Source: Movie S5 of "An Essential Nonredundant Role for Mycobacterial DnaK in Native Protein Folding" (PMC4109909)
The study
The authors put DnaK, an HSP70-family chaperone, under a promoter induced by anhydrotetracycline (ATc) in Mycobacterium smegmatis, so that it can be removed or restored, and follow protein folding, protein localization and cell growth.

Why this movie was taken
It belongs to a set following cells as they leave conditions in which protein aggregates form. Strain MGM6010 constitutively makes firefly luciferase, used as a model folding protein, fused to the yellow fluorescent protein mCitrine. DnaK was depleted for 24 h by withdrawing ATc, a treatment used here to form luciferase aggregates; cells were then placed on an agarose pad containing ATc, to re-induce DnaK, at 37°C. Single panel: yellow is luciferase-mCitrine (YFP, 250 ms exposure), overlaid on a grey DIC image of the cells. DnaK itself is not fluorescent. One image every 20 min for 15 h 20 min; no clock is printed. The white bar is 2 µm in the matching figure; its length is not stated for the movie.

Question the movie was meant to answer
After DnaK is restored, what happens to the luciferase-mCitrine signal and to the cells over time, and where?

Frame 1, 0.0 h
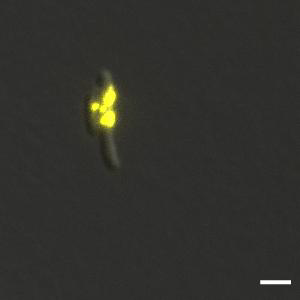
These few *Mycobacterium smegmatis* rods have come through 24 h without fresh DnaK synthesis, and much of their luciferase-mCitrine is packed into dense bodies. Normally DnaK, an ATP-driven HSP70, works with DnaJ-type co-chaperones and a nucleotide exchange factor, GrpE, to bind exposed hydrophobic stretches of new or unfolded proteins and release them to fold. In other bacteria it also partners the disaggregase ClpB to pull proteins back out of aggregates. Firefly luciferase folds poorly without such help, so it is a sensitive client. mCitrine can stay fluorescent inside an aggregate, so the signal reports where luciferase is, not whether it is folded.

At the start, two large and two smaller bodies, bright enough to saturate, lie where the small group of cells meets, while the long free arm of one rod is nearly dark. That contrast fits aggregation rather than soluble protein filling the cytoplasm. The crowding hides cell boundaries, so I cannot assign every body to a cell or a pole.

ATc in the pad should now be restoring DnaK, unseen. Mycobacteria elongate at their poles, so the test is whether growth resumes and whether old aggregates dissolve, are degraded, or persist and are inherited by some descendants while new luciferase stays soluble.

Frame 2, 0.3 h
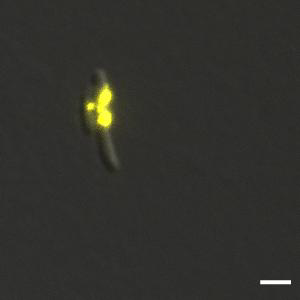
The cells still hold their luciferase-mCitrine in the same few dense bodies, so 20 minutes on ATc has brought no visible clearance. The small central body now seems joined to its large neighbours. Because the signal is saturated and the cells overlap, a slight shift or change of focus could close that gap, so I would not call it fusion.

The side cell also shows a faint, even glow beside its small focus, a little clearer than before. That could be some soluble luciferase-mCitrine, or glare from the adjacent aggregates.

The free arm bends slightly more relative to the cluster and may reach a little farther, but this is too small to establish renewed growth; the cells could simply be settling on the pad. Little change is expected so soon: ATc must enter, release the repressor and allow *dnaK* to be transcribed and translated, and healthy *M. smegmatis* takes roughly three hours to double.

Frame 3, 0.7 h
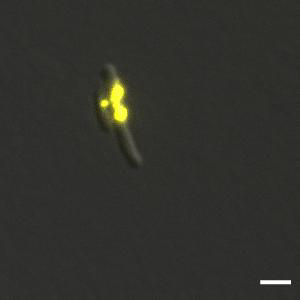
The aggregates remain intact and fixed in place about 40 minutes after ATc was restored, while the cells around them already seem to be lengthening. The whole group has shifted and rotated slightly on the pad, and the dense luciferase-mCitrine bodies have moved with it, keeping nearly the same spacing. That fits large bodies confined within crowded cytoplasm, where they diffuse very little, although 20-minute sampling would miss brief movements.

The side cell's focus looks slightly smaller and crisper, and the faint glow beside it is weaker. If DnaK were releasing luciferase, the surrounding cytoplasm should brighten, so this does not support disaggregation; a small focus change explains both better. It also weakens the earlier suggestion of soluble luciferase there. The bridge between the large bodies persists, but overlap remains possible.

From end to end the group is about 7% longer than at the start, gained in two similar steps, and the long arm has become more curved, not straighter. This is therefore probably growth. It comes too early to credit to new DnaK, which is probably only starting to accumulate; the cells may never have fully stopped, or the fresh pad may have restarted them. Neither clearance nor division is visible.

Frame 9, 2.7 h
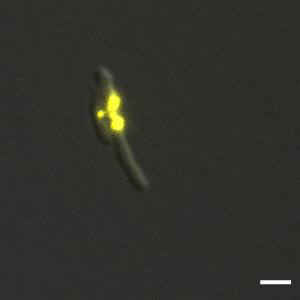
The cells keep growing while the old aggregates stay behind. Over two hours the group has lengthened steadily by a little over a fifth, at about the same rate as in the first 40 minutes, so there was no visible lag after transfer. The free arm and the opposite end have each moved away from the large luciferase-mCitrine bodies, whose spacing is almost unchanged. That fits mycobacterial tip growth, in which new wall is added near the poles and the older cell body, with its trapped cargo, is not stretched. Because the rate has not stepped up as DnaK should be accumulating, this movie gives no sign that restored DnaK started the growth, though it may help sustain it. No division is clear.

The bodies look slightly smaller, most noticeably the side cell's focus, and the bridge has narrowed. Slow disaggregation or degradation could do this, but so could bleaching, compaction or focus. The lengthening arm has gained at most a slight, even glow without new foci, a hint that newly made luciferase is staying soluble, or that some has been released; saturation prevents a balance between the two pools.

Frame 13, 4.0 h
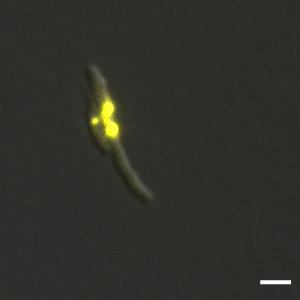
The cells keep elongating at both free ends while their old aggregates stay in the middle. The group gained roughly another seventh in length in 80 minutes, close to its earlier rate. The gain is shared about evenly between the long arm and the opposite end, while the large luciferase-mCitrine bodies stay almost the same distance apart. This strengthens the case for polar growth around immobile cargo. The side cell's lower end extends little, and I see no septum or separation.

The diffuse glow now reaches both growing ends, and no new foci form there. Growth alone would dilute it, so soluble luciferase-mCitrine is probably being supplied faster than it is diluted. Newly made protein kept soluble by restored DnaK is my preferred source, but luciferase released from aggregates would look the same; near the bodies, glare also contributes. The upper large body looks slightly smaller while the lower one has hardly changed, so any disaggregation is slow and uneven at most.

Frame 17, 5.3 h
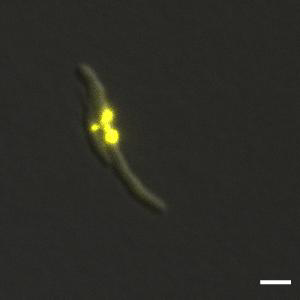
All the recognisable growing ends are now extending, including the one that lagged. The side cell's lower end has pushed clearly farther from its small focus, sliding along the long arm, so my 4.0 h remark that it extends little no longer holds. The two outer ends again lengthen about equally, adding roughly another seventh to the group. At that pace its length would double in about seven hours, and I still see no septum or separation, so recovery is probably incomplete, although overlapping cells make this a poor measure of any one cell's growth.

The luciferase-mCitrine bodies keep nearly the same spacing, so growth continues to leave old cargo behind. The upper body again looks slightly smaller while the lower one persists; slow extraction by DnaK and ClpB is possible, but so are bleaching and compaction. The extending tips remain faintly and evenly fluorescent without new foci, as expected if restored DnaK keeps new luciferase soluble.

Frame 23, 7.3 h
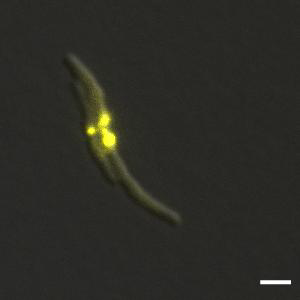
The cells are now growing out from the aggregates at a fourth end. From about 6.7 h a pole, probably the side cell's upper one, emerges along the flank of the upper cell, although with the boundaries hidden, a new pole from an unseen division is possible. The other three tips have advanced by similar amounts from the nearest bodies. The group is about a fifth longer after two hours, so growth is steady but not accelerating, and no septum is clear.

The dense bodies keep almost the same spacing, but the upper one and the bridge below it have shrunk gradually, while the lower body and the side focus persist. Bleaching alone should dim all of them, so uneven loss makes slow extraction or degradation more plausible, though saturation could hide losses in the larger body. Diffuse luciferase-mCitrine has brightened above the upper body, where released or new protein could contribute, but overlapping cells add signal there too. The tips still have no bright foci.

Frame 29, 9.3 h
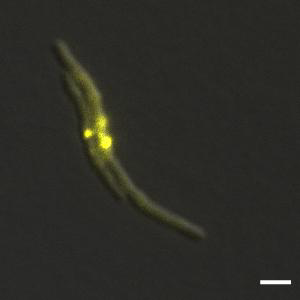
The upper aggregate is now visibly losing luciferase-mCitrine. It and the bridge below it have faded gradually out of saturation and become softer. The lower body is still saturated but about a quarter smaller, whereas the side focus has not measurably changed in size or brightness. Bleaching alone should not spare the smallest body, so this uneven loss argues for slow extraction by restored DnaK and ClpB, or proteolysis, of the upper body. The argument is not complete: saturation could hide loss in a very dense side focus, and the upper body may have drifted from focus.

The group lengthens by another fifth in two hours. The long arm now extends faster than the opposite end, while the aggregates keep almost the same spacing. The flank pole and the side cell's lower tip have moved similar distances from the side focus, which strengthens the view that they are two poles of one cell growing around its old aggregate. Diffuse signal persists in the growing arms without new foci, and no septum is clear.

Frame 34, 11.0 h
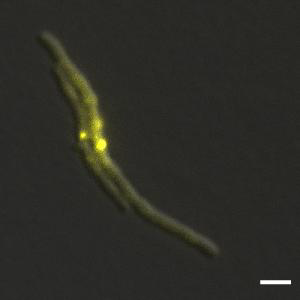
The side cell is now losing its old aggregate too. Its luciferase-mCitrine focus shrinks step by step and is clearly smaller and less saturated by 11.0 h, while the larger lower body stays bright and only slightly smaller. The upper body stays dim and diffuse, with little further loss. My 9.3 h point that the side focus outlasts the upper body is therefore weaker. Slow extraction by restored DnaK and ClpB would suit a small body, which has more surface for its volume, but bleaching would also bring it out of saturation first.

The cells keep growing around this cargo. The group is about a seventh longer, and the long arm again gains more than the opposite end. Both poles of the side cell advance from its focus. Diffuse signal fills the arms without bright new foci.

A slight shoulder has formed in the upper cell above the fading body, with a notch below the side focus. Either could be an early division site, but bending or overlap would look similar.

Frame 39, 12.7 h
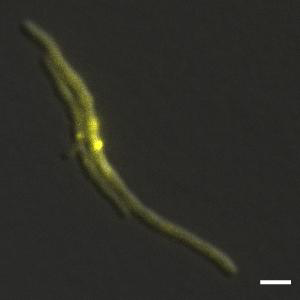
The old aggregates keep shrinking while the cells' soluble luciferase-mCitrine rises. The side focus drops out of saturation to a faint spot, losing more than half its excess over the cytoplasm in 1.7 h, and the lower body is smaller but still saturated. Meanwhile, diffuse signal strengthens in the arms and between the two larger bodies. Bleaching cannot brighten cytoplasm, so slow extraction by restored DnaK and ClpB gains some support. New synthesis could still supply the soluble pool, while bleaching or proteolysis shrinks the foci.

Just beyond the lower body, a bright stretch of cytoplasm ends fairly abruptly partway along the long arm, and that edge moves steadily away from the body. It is probably a hidden pole of the cell holding the lower body, growing along its neighbour, so some of the extra brightness there would be overlap rather than released protein.

The group lengthens by about a sixth, again mostly through the long arm, without bright new foci. The side cell's lower tip advances less than its upper one.

From about 11.7 h a faint, narrow projection extends sideways from the notch below the side focus. It could be a branch, or a new pole pushed aside after an unseen division; extruded material is also possible, so division remains unproven. The upper cell's shoulder has smoothed, weakening my suggestion of a division site there.

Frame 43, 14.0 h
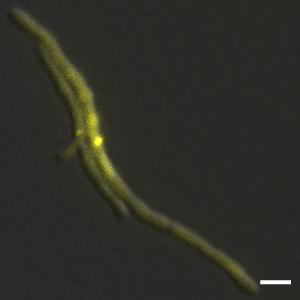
The side cell is opening a new growth zone at the notch beside its old aggregate. The sideways projection lengthens by about two fifths and thickens, and now carries a faint luciferase-mCitrine glow, so it probably contains cytoplasm, making the extruded material I allowed at 12.7 h unlikely. Meanwhile, the cell's lower tip has nearly stalled. A new pole pushed aside after an unseen division would fit, as mycobacterial daughters often separate at an angle, but a true branch would look the same without a visible septum.

The side focus has stopped fading: it is about as bright as at 12.7 h, roughly twice the cytoplasm beside it. The lower body is about a third smaller and rounder but still saturated. A steady exposure should not fade the side focus and then spare it, so bleaching alone explains its course poorly; a focus change could contribute. Diffuse signal stays strong in the neighbouring cytoplasm and arms, without bright new foci, consistent with slow extraction plus new soluble synthesis.

The group lengthens by another seventh, the long arm gaining about twice as much as the opposite end. At 14.0 h a kink appears midway along that arm, and luciferase-mCitrine across it falls to about half the level on either side. That suggests a septum or a cell junction there, so this is probably an early division site.

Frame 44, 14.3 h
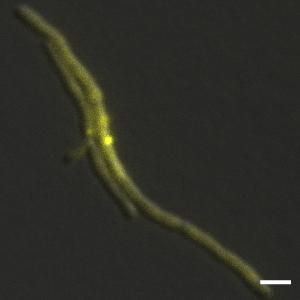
The side cell keeps building at its new growth zone while its older lower pole stays stalled. The sideways projection reaches roughly a tenth farther from the notch in 20 minutes, whereas the lower tip holds its distance from the old aggregates. Stopping one end while another grows suits either a newly separated daughter pole or a branch that has drawn wall synthesis away from the older tip; no septum is visible to decide.

The long arm again gains more than the opposite end. The kink midway along it persists, and luciferase-mCitrine across it is still about 40% dimmer than on either side. A gap that lasts in the fluorescence itself is hard to put down to DIC shading, so division there is the likelier reading, although no septum is resolved.

The lower body is still saturated and perhaps slightly smaller. The side focus remains a faint, distinct spot, so complete clearance is not shown. The whole group has drifted on the pad with these bodies keeping their spacing, and no bright new foci appear, consistent with restored DnaK keeping new luciferase soluble.

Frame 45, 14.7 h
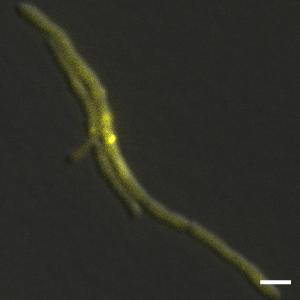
The side cell keeps feeding its sideways growth zone, while its older lower pole still does not advance. The projection reaches slightly farther from the notch, by only a few percent, and its base now appears more continuous with the cell beside the side focus. That leans a little toward shared cytoplasm, as in a branch, but a daughter still attached by its wall would look much the same.

The outer ends continue to extend, the long arm gaining about twice as much as the opposite end. The kink midway along the arm persists, and the luciferase-mCitrine gap across it is as deep as before, a little over half the level on either side. A gap that stays at the same structure through three successive images is unlikely to be noise or shading, so the case for a division site holds.

The side focus looks softer but is no dimmer than at 14.3 h, while the lower aggregate remains saturated and the upper one looks slightly crisper. Such opposite changes in 20 minutes are probably focus rather than new clearance or re-aggregation. The arms still form no bright new foci.

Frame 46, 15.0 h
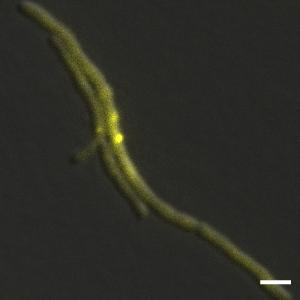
The cells go on extending from their tips, and the old aggregates stay where they were relative to one another. Measured from the lower body, the long arm gains at least three times as much as the opposite end; its tip now reaches the edge of the field, so this is a minimum. Most of that gain lies beyond the mid-arm kink, as expected when new wall is added near the pole. The kink is sharper, and the dimmer luciferase-mCitrine gap across it persists, again favouring a division site.

The sideways projection reaches about a tenth farther from the notch, while the side cell's lower tip advances by at most a few percent. The projection's base now looks greyer and less continuous with the side cell, undercutting my 14.7 h lean toward a branch.

The side focus is still a distinct, faint spot, little changed since 14.3 h. Old aggregates therefore persist after 15 h of ATc, while the growing arms keep a diffuse signal without bright new foci, consistent with restored DnaK keeping new luciferase soluble.

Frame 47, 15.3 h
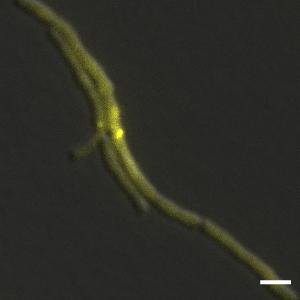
The side cell now looks more like two cells than one branched cell. The sideways projection runs into the cytoplasm holding the faint side focus, while the part below seems to begin at its own greyish end beside the notch. That fits an unseen division in which the upper daughter's new pole grew out past its sister, although I still see no septum. Neither the projection nor the lower tip advances measurably this time.

The long arm's dim gap persists as a sharper notch with the two sides slightly offset, which strengthens the case for division there. Both outer ends now leave the field, so their growth cannot be measured.

The upper body is softer, and the lower one slightly smaller but still saturated; over one interval, focus could explain both. After 15.3 h the old luciferase-mCitrine aggregates are reduced but not gone, and remain where the cells were first clustered. The new arms carry diffuse protein without bright foci, consistent with restored DnaK keeping new luciferase soluble, though the signal cannot show whether it is folded.

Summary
DnaK binds unfolded proteins and helps them fold; in other bacteria it also works with ClpB to extract proteins from aggregates. At 0 h, after DnaK depletion, these *M. smegmatis* cells hold much of their luciferase-mCitrine in a few dense bodies, and their free arms are nearly dark. The cells elongate from the first frames, by about 7% in 40 minutes, and then keep a similar relative rate, doubling the group's length roughly every seven to nine hours. The aggregates keep their spacing while the tips move away, as expected when mycobacteria add wall near their poles. A faint diffuse glow reaches the growing ends by 4.0 h and becomes clearly stronger after about 12 h.

The upper body fades out of saturation by 9.3 h. The side focus holds until 10.3 h, fades to a faint spot by 12.7 h and then changes little; the lower body shrinks but stays saturated. The group becomes about four times longer by 14.3 h. A sideways projection appears beside the side focus from about 11.7 h, and a lasting dim notch crosses the long arm from 14.0 h. Both are probably divisions, although no septum is resolved.

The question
This movie answers the question partly. After ATc is restored, the cells grow without a visible lag, their old aggregates shrink slowly and unevenly where they lay, and luciferase-mCitrine becomes diffuse throughout the growing arms without bright new foci. Comparing 0.0, 4.0, 9.3, 12.7 and 15.3 h shows this; clearance is incomplete at the end.

The movie does not show where the soluble protein comes from. Release by DnaK, new synthesis, proteolysis of the foci and bleaching could all contribute, and saturation prevents a balance between pools. Near the lower body, overlap with a hidden growing pole probably adds brightness. Fluorescence does not report luciferase folding. DnaK is not visible, and without an uninduced control neither growth nor clearance can be assigned to it here; growth that starts at once and shows no later step gives no sign of a DnaK-driven recovery.

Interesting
First, aggregates disappear at different rates: the upper body fades before the smaller side focus, while the lower body persists. They may differ in compactness or chaperone access. The side focus holds, fades over about two hours and then levels off, which bleaching alone explains poorly, though mCitrine does fade appreciably in non-growing cells in other movies of this set. I am fairly sure of the pattern, not the cause. Unsaturated z-stacks with labelled ClpB, and a ClpB-depleted strain, would test this.

Second, the first likely divisions come only after the group has about tripled in length, whereas healthy *M. smegmatis* divides about every 3.6 h [PMC6978421]. Division may lag behind growth, perhaps because division proteins misfolded or DNA replication lagged. I am confident of the elongation, less so of the delay, because septa could be hidden. A membrane dye, FtsZ and DNA reporters, and undepleted cells would show it.

Third, a sideways projection grows beside the old side focus as the cell's lower tip stalls. It is more likely a daughter's new pole pushed aside after an unseen division than a branch, with moderate confidence: similar sideways poles appear during outgrowth in another movie of this set, and lateral buds were not seen in wild-type *M. smegmatis* in one study [PMC5430687]. Fluorescent D-amino acids, a Wag31 (DivIVA) reporter and photobleaching across the junction would separate the two, and many cells would show whether aggregates influence the site.

